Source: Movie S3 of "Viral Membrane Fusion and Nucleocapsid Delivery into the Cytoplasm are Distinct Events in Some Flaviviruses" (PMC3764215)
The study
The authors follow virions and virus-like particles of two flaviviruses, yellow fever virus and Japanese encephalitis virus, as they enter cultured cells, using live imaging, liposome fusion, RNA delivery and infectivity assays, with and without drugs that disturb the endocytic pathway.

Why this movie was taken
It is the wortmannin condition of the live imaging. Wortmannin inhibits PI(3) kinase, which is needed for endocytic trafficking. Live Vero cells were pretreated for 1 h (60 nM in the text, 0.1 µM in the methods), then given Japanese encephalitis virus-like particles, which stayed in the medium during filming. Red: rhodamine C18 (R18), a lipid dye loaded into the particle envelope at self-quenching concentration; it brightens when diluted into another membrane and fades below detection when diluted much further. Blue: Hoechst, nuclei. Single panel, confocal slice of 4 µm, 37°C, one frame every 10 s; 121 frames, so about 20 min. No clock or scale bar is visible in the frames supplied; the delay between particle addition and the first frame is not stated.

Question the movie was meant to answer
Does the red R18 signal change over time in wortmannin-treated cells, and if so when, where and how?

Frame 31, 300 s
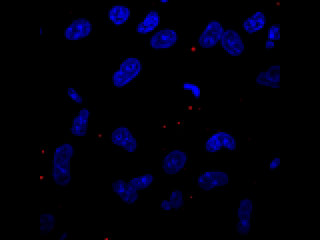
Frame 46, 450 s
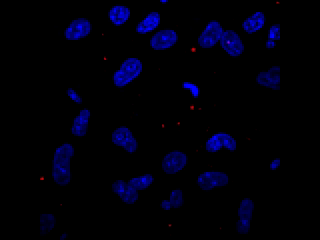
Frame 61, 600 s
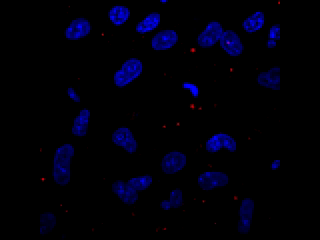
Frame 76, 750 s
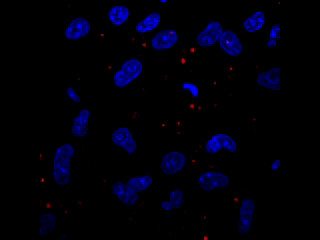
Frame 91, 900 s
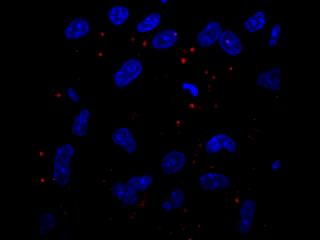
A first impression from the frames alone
Faint irregular R18 patches switch on in several cells within about one minute, some 9-10 min after particles appear. Seen: the cells hold mostly compact puncta up to about 540 s. Between roughly 580 and 650 s faint irregular patches become visible at several distant sites. My earlier counts go from 13 to 24 over 170-600 s, then to 35 by 750 s, so the net gain rises from about 1.5 to about 4.4 per minute, then slows to about 2.7 per minute by 1200 s. Simple capture from a thinning suspension should slow steadily rather than speed up after a lag. Inference: a step with a lag, such as uptake and delivery to an acidic compartment, may begin to dequench R18 at about this time, so wortmannin would not block every dequenching step. Sedimentation of dim clumps, slow dye leakage crossing the detection limit, or a small focus change could mimic it.

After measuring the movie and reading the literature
Red dye signal speeds up after a lag
In one movie of drug-treated cells given dye-loaded virus-like particles, red signal stays low for about seven minutes and then climbs several times faster, but the patches appear one after another over many minutes rather than together, and cells without this drug show a late rise too.

What this movie cannot show comes first: with one dye and no acid block alongside wortmannin, neither acid dependence nor the difference between arrival and brightening can be tested.

The cells were treated with wortmannin and bathed in R18-loaded Japanese encephalitis virus-like particles. The first reader saw faint patches come on in several cells within about a minute, near 10 min, and suspected delivery to an acidic compartment.

The patches are real: stationary, irregular and long-lasting. So is the acceleration, in the one wortmannin movie and in 4 of 4 field quadrants. Persistent red bends at frame 49-50 and then rises 5.5 times faster; without filtering the bend is at frames 44-48. The lag is thus about 7 min after particles appear.

The common switch-on is not there. Only 6 of 44 dim sites start in frames 59-65, where a smooth rate predicts 4.8; a second site set gives 7 of 59. The named areas start at different times, and the patch in the upper-left-centre cell is visible by frame 54. Drift and focus explain little: drift is at most 0.1 px and nuclear blue falls about 5%, though one of four old puncta brightens 1.53-fold.

The late bend is not peculiar to wortmannin: 2 of 2 other movies have one, untreated near frame 34-40 after an early fall, nocodazole near 32-41. Sites in the wortmannin movie start later and more widely spread, but one movie per condition with unequal background proves nothing.

Uptake followed by lipid mixing at different times is the most economical cause (inference). Arrival is a serious rival: floating clumps increase modestly, clumps cross the lower-centre area as patches form, 13 of 44 dim sites rise within 3 frames, and weak local signal precedes 23 of 44 onsets against 25% expected. Against it, brighter clumps do not precede dim onsets more than by chance, and floating flux falls after frame 80 while signal keeps rising.

The paper already makes the central claim: dequenching under wortmannin, a gradual increase, and particles with onsets from about 70 to 630 s. Its scattered onsets under nocodazole and anti-BMP look alike, and its chloroquine block and lag-then-rise field curve come without wortmannin. Dengue fusion spread over 5-17 min is known, and JE-VLPs hemifuse within seconds of acidification. What remains is an unplotted field curve and onset spread for this drug: a small addition.

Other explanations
1. Arrivals sped up (about 30% as main cause; likely contributes). For: one-frame floating clumps go from 31 per 10 frames (31-50) to 36, 38 and 50 (51-80); flux from about 10,600 to 17,500; clumps cross the lower-centre area at frames 56-64; some sites jump in one frame; 13 of 44 dim sites rise fast; local signal >15 shortly before dim onset in 23 of 44 sites against 25% (p=8e-5), which may be a landing or the site's own early signal. Against: floating flux falls back after frame 80 while signal keeps rising; new small stayers rise more (5 and 0 to 8, 15, 13, 13 per 10 frames); no excess of brighter clumps before onset (>30: 8/44, p=0.29; >60: 3/44, p=0.40; >100: 0/44).
2. Slow non-fusion R18 transfer crossing the detection limit (about 10%). For: gradual rise in most sites. Against: threshold hardly changes the spread; onset unrelated to final intensity (rho -0.11, p=0.46). Later sites have steeper normalised slope (rho 0.42, p=0.005), but that measure divides by remaining time and is biased. Chloroquine result argues against it only in cells without wortmannin.
3. Focus, gain or drift (under 5%). For: 5% loss of nuclear blue; one of four old puncta up 1.53x. Against: three of four within 10%, no drift, scattered onsets.
4. Synchronous trigger at 9-10 min (under 5%). Against: checks.

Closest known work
Nearest: PMC3764215 (source, opened in passages): same movie; dequenching and gradual rise under wortmannin; lacks field curve and onset spread for this drug. Left as new: only that curve and spread. PMC2592694 (opened passages): DiD-labelled dengue in BS-C-1, first fusions at 5 min, nearly all by 17 min; same minutes-long spread, other virus, no wortmannin in the passages returned. PMC4607419 (opened passages): dengue-3 in Vero, acid-resistant penetration from 5 min, half by 12 min; infectivity, not dye. PMC4635454 (opened passages): R18 JE-VLPs hemifuse about 7 s after acidification on planar membranes, so a delay of minutes would lie upstream; no cells. PMC3297528 (abstract only): HIV-1 lipid mixing without full fusion when endocytosis is blocked.

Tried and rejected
Synchrony scans in the wortmannin movie: no excess at frames 59-65 or elsewhere. First landing test was biased because its window included the onset; a strict earlier window removed the enrichment for clumps >30 and above but left it for >15. My first reading that old puncta were uniformly steady was too strong: one of four rises 1.53x. Dim sites lie no nearer to nuclei than random points (8.8 against 8.9 px). New-stayer counts cannot be compared with S1 and S2, whose background defeats the detector. Site synchrony in S1 and S2 gave small p values, not trusted because boxes share diffuse signal.

